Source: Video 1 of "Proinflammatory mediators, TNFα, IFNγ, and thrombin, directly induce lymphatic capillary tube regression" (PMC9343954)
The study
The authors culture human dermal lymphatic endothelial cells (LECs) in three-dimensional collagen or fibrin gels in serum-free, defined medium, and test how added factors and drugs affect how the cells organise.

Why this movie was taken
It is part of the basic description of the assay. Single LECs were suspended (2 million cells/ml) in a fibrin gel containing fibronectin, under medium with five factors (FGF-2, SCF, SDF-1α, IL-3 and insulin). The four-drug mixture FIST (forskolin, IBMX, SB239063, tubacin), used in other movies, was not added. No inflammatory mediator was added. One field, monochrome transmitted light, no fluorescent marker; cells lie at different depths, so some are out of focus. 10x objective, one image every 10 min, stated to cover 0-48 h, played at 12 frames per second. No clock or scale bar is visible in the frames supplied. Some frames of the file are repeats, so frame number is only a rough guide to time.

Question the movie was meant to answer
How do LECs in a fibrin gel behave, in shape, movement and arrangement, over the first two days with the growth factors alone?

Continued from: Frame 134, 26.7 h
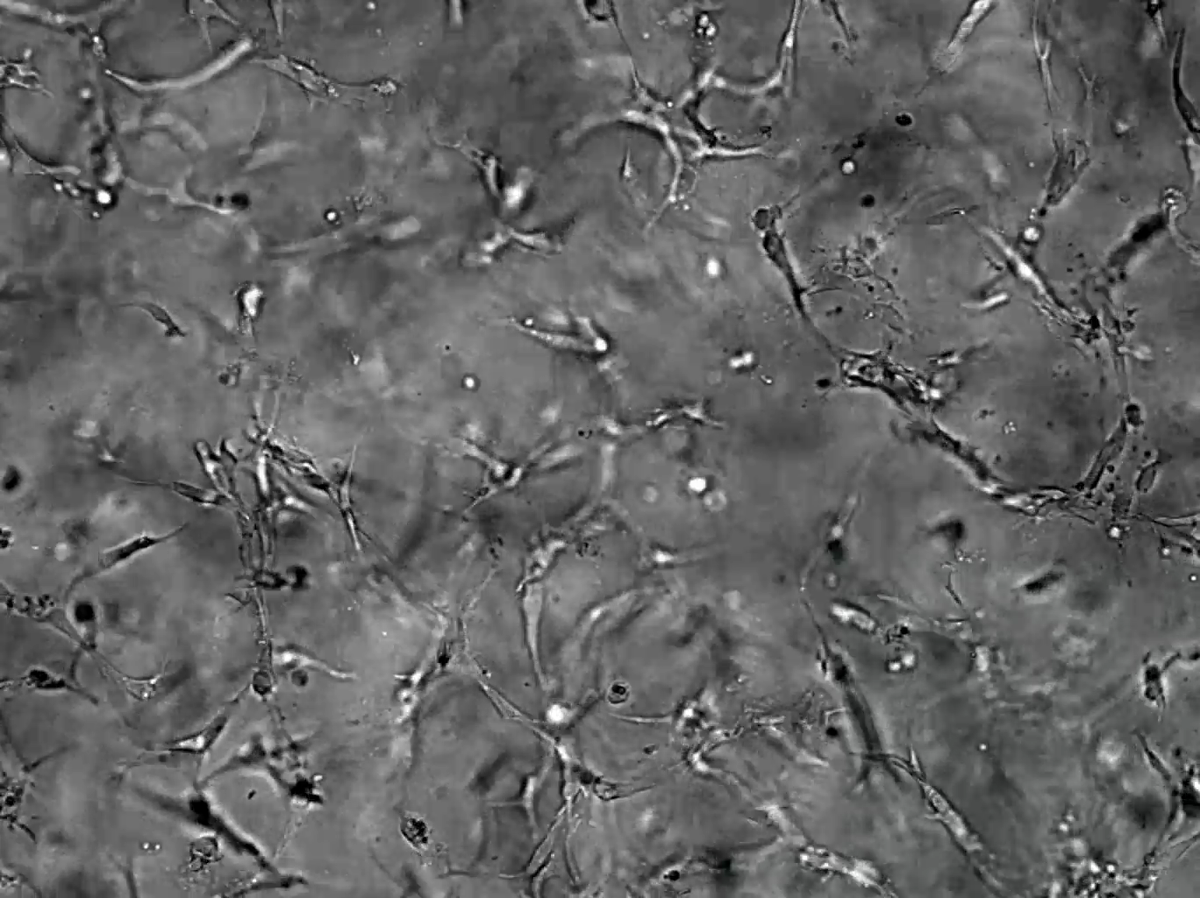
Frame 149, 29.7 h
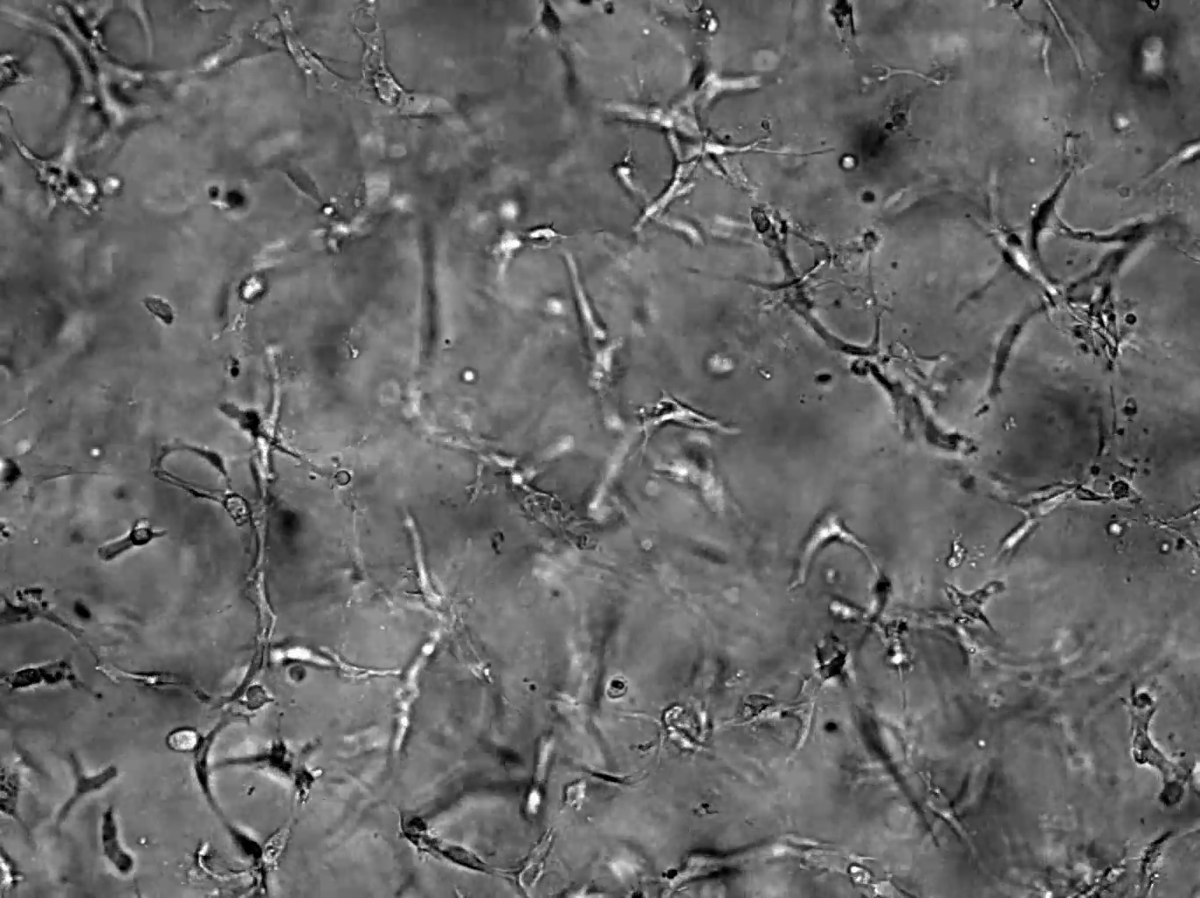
The LECs are redistributing from the left hub into longer cords, so even this anchor-like group is being reshaped. A diagonal cord running from it to the branched group below and to its right is continuous at 27.3-27.7 h, splits into separate compact bodies by 28.1 h, and has left only faint traces by 29.7 h. Adhesion between the cells, or their grip on fibrin, probably gave way under traction, after which they rounded or moved off; death of some cannot be excluded.

Other links recover or strengthen. The hub's lower branch, already a cord at 26.7 h, loses its lower end by 28.1 h but runs nearly continuously to the lower-left cells again by 29.7 h as the hub thins out, suggesting that cells moved into it. A horizontal process reaches the branched group around 27.1-27.3 h and is joined to it at 29.7 h.

On the right, the long cord separates again from its lower part after 27.7 h and ends bluntly, while cells above spread into a branched assembly with thick arms. Lumens remain undemonstrated.

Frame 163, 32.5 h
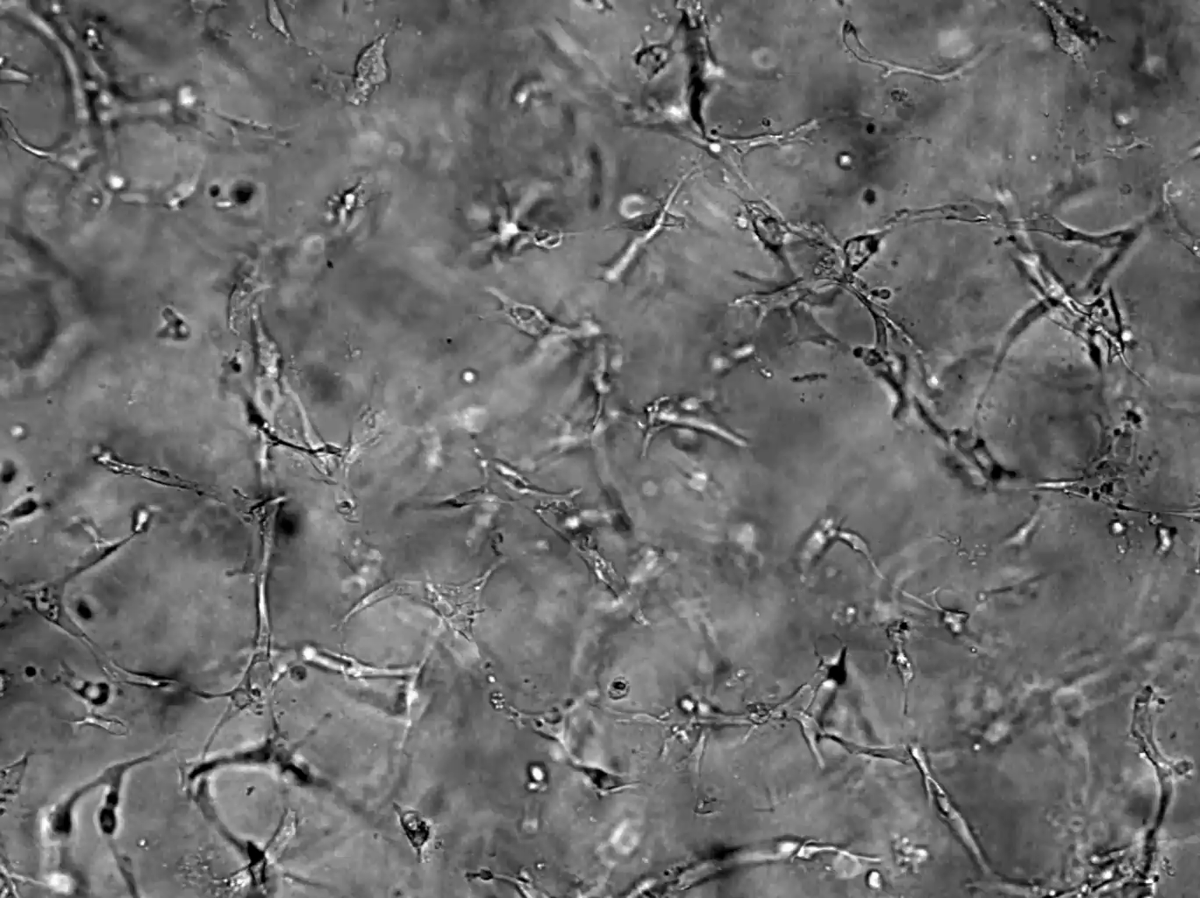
The LECs are reconnecting separated cords, so branch turnover now yields larger, though still changeable, assemblies. On the right, the blunt-ended cord advances from about 30.7 h and reaches its lower neighbours by 30.9-31.5 h. Its upper end joins the top branched assembly around 31.1 h, and a strand to the right-hand group appears by 32.5 h. Repeated rejoining along the same route fits cells reusing tracks cleared in the fibrin, or following fibres aligned by traction; in other endothelial assays, cells can move through tunnels already cleared by MT1-MMP without needing that protease again (PMC9441561).

The left hub's cord lengthens upward to meet a rounded cell by 30.7 h, then spreads a webbed side branch by 32.1 h.

In the centre, a long, smooth spindle turns ragged within an hour, and a cell body then extends leftward. Such rapid collapse suggests this smooth outline was cell shape under tension, not a tube. Below, a horizontal chain appears by 32.5 h, too recent to call stable. Lumens remain unproven.

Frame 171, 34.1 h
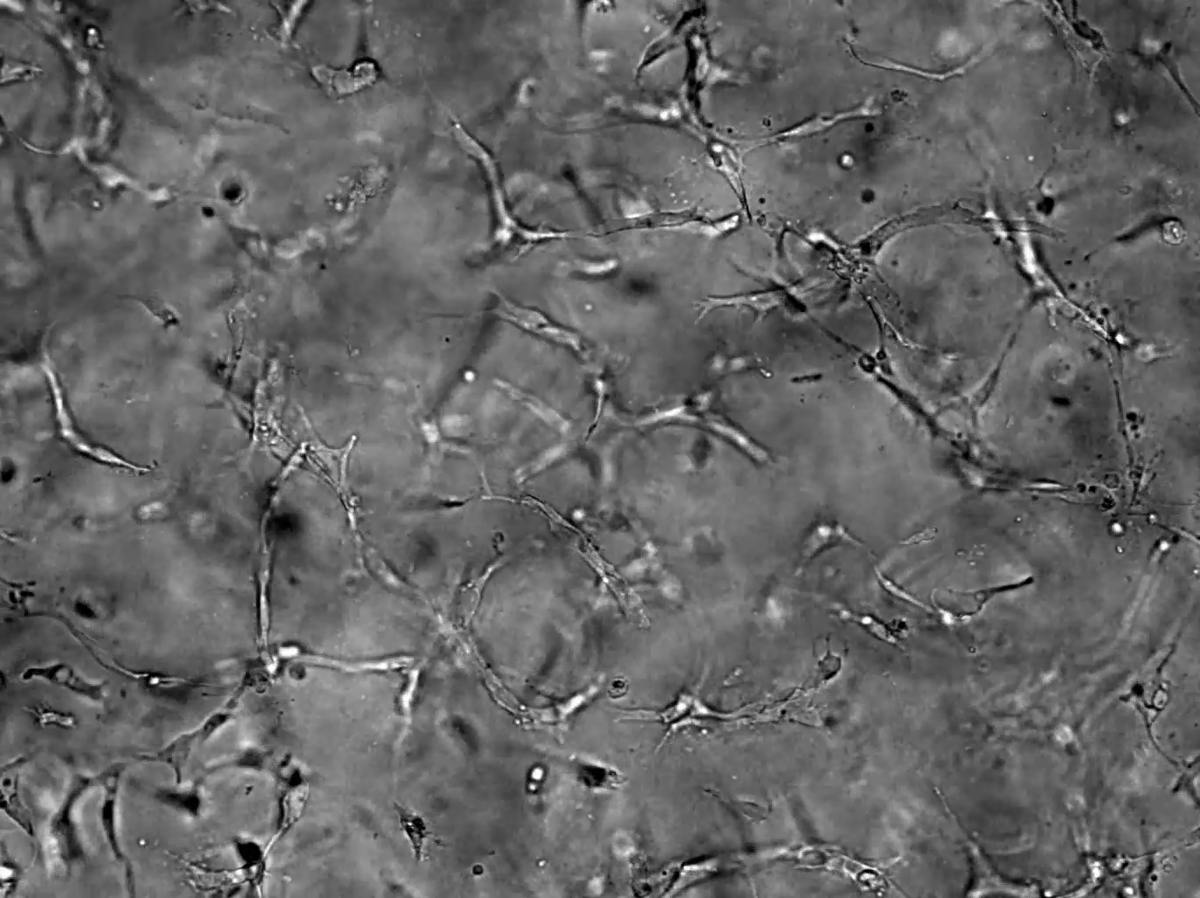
The LECs are joining the left hub to the central groups, with cells on both sides of the gap contributing. The hub's webbed side branch sends a strand inward that lengthens from about 32.9 h and meets a broad, fan-shaped cell by 33.9 h. That cell has meanwhile put out a thick process to the lower chain, already continuous by 32.9 h, and loses its arm on the hub side by 33.9 h, leaving one long cord by 34.1 h. Losing an unattached arm while tensioned contacts persist fits selective stabilisation, probably through integrin adhesions and actomyosin pull, though a junction cannot be confirmed.

Above, a compact, star-shaped cell thickens a long, fine process into an elongated branch, whose tip reaches the edge of the top assembly by about 33.5 h.

Links are still lost elsewhere: the lower horizontal chain separates from the lower-right cord between 33.1 and 33.5 h, and the thick arch below the hub breaks up by 34.1 h. The long right-hand cord persists, so turnover is local. Lumens remain unproven.

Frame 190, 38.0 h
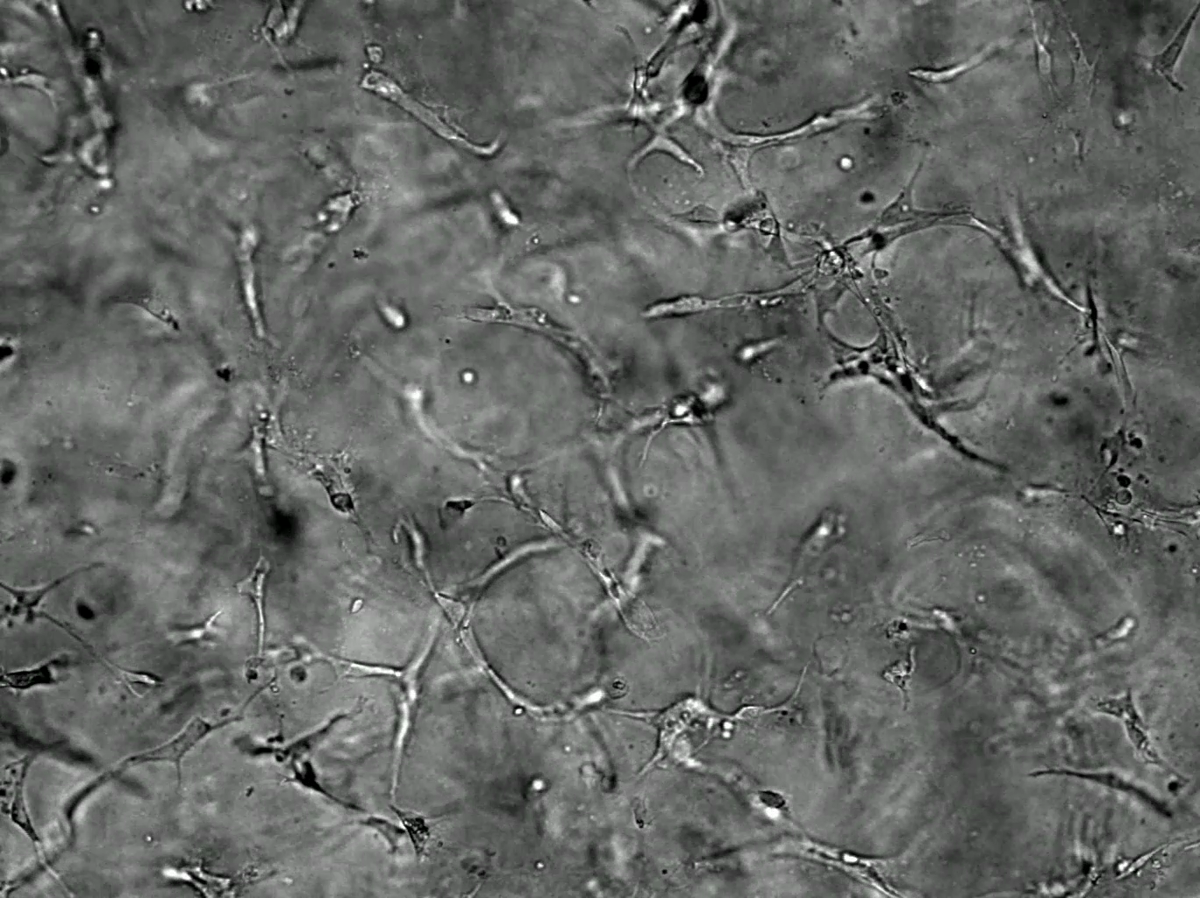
The LECs are again taking the left hub apart while a longer chain builds below it, so cord integrity is being decided locally. The hub's diagonal cord separates from the central node by 34.7 h, stays elongated until 36.2 h, then by 36.8-38.0 h shrinks to a compact body in a granular trail. Such slow holding and fast failure suggests that cell tension exceeded adhesion, though death could leave the same remains. The hub's long lower strand also ends up in separate pieces.

Below, the central arch joins the lower chain by about 35.3 h, and that chain reconnects with the lower-right cord around 37.4 h, undoing its earlier separation. Above the arch, an elongating cell meets the star-shaped cell's cord by 38.0 h.

The arm that had just touched the top assembly is lost by 34.7-35.3 h, so contact alone did not stabilise it. The right-hand cord keeps its upper arch, encloses a rounded patch of gel from 35.3 h and extends a blunt process toward the centre, but its lower end detaches by 38.0 h. That opening is mesh between cords; lumens remain unproven.

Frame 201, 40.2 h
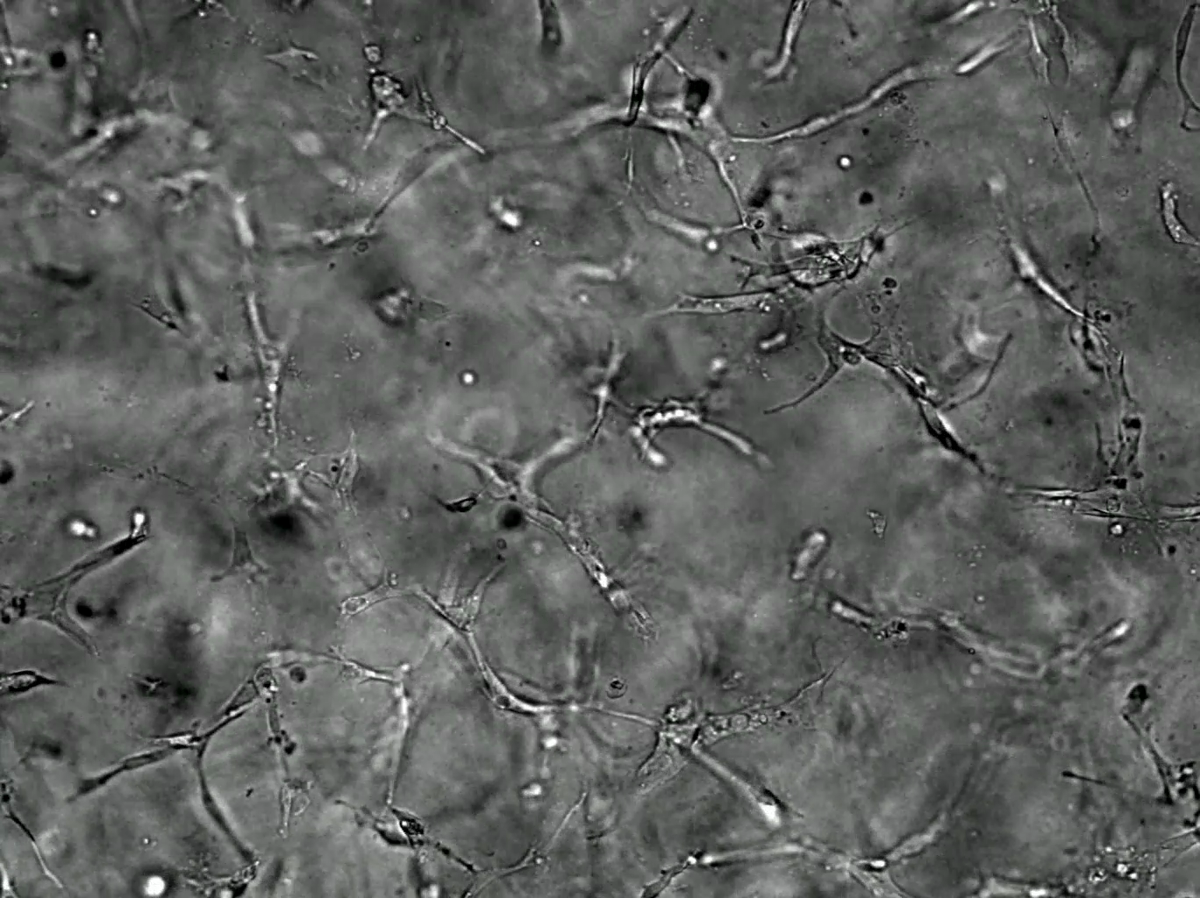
The LECs are building long upper cords while loops elsewhere open. The left hub's separated pieces rejoin into one vertical cord by 38.8 h, but from 39.4 h its lower part turns beaded and thins, detaching by 40.2 h. The compact body left by the diagonal cord re-extends thin processes from 38.4 h, which weakens the earlier suggestion of death and favours retraction after lost adhesion.

The top assembly pushes its leftward arm outward from about 39.0 h. By 40.2 h it meets a spindle cell and a strand leading back toward the hub's cord. This link is new, so its stability is unknown.

On the right, the upper arch is lost around 39.0 h and its cells bunch together, while the lower end rejoins its neighbours by 40.2 h; probably contraction at one end accompanies protrusion at the other. In the centre, the arch's upper arm disappears as another branch forms above. A separate chain assembles at lower right from 39.0 h. Lumens remain unproven.

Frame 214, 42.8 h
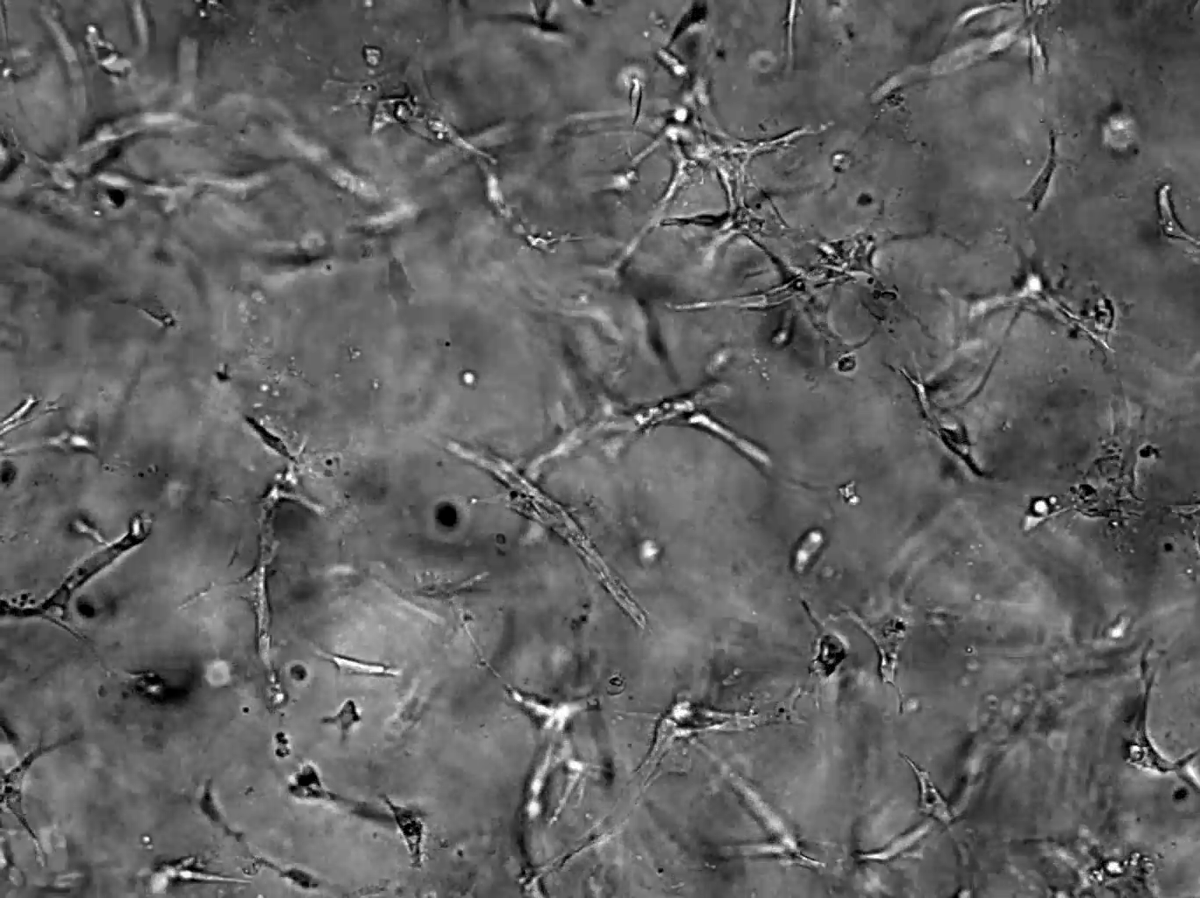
The LECs are losing long links faster than they replace them, so the cord system is fragmenting again rather than maturing. The link between the top assembly and the left hub, new at 40.2 h, parts by 41.0 h, just before the assembly's long rightward arm breaks between 41.0 and 41.2 h; its cells then carry many shorter branches. The hub's vertical cord shortens to a lone spindle by 41.0 h and is gone by 42.4 h, leaving granules. Contractile pull probably outstrips adhesion to neighbours or fibrin, although death or movement out of focus could contribute.

The centre shows the opposite: the forked cord meets the bright arched cells by about 41.0 h and holds as its lower arm straightens. Nearby, a compact cell appears to cross open gel toward it until 42.4 h.

Below, the arch turns into a thick downward branch, while the lower-left mesh and the new lower-right chain break up. A vertical cord appears beneath the old hub by 42.8 h, perhaps partly by rising into focus. Lumens remain unproven.

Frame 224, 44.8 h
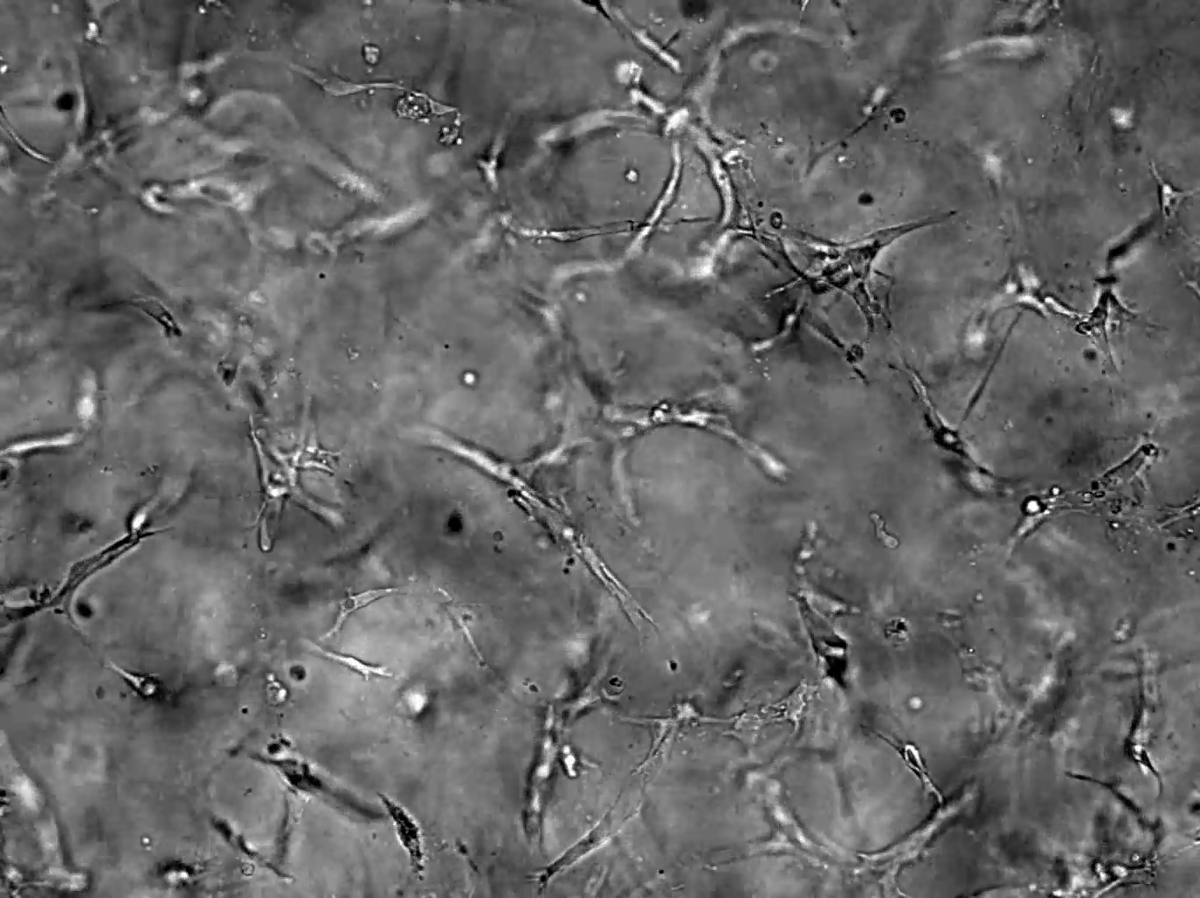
The LECs are retracting from some links while rebuilding others, so late fragmentation is offset locally rather than complete. Beneath the old left hub, the vertical cord shortens steadily from its lower end and by 44.8 h is a compact, many-branched cell or group. Its upper end holds and new short processes appear, fitting lost lower adhesion followed by renewed probing more than cell death. In contrast, the fine strand from the thick, Y-shaped assembly below to a curved cell above it holds until 44.0 h, then thins away at its lower end, as expected if tension exceeded its grip. A small star-shaped cell spreads toward the lower-left chain and merges with its outline by 43.8 h.

The top assembly exchanges spiky branches for longer, smoother arms; around 44.2 h one meets the upper-left cord, enclosing gel in a mesh loop that looks finer by 44.8 h. The central forked cord persists, and lower-right cells form a thick curved cord. Smooth arms still do not demonstrate lumens.

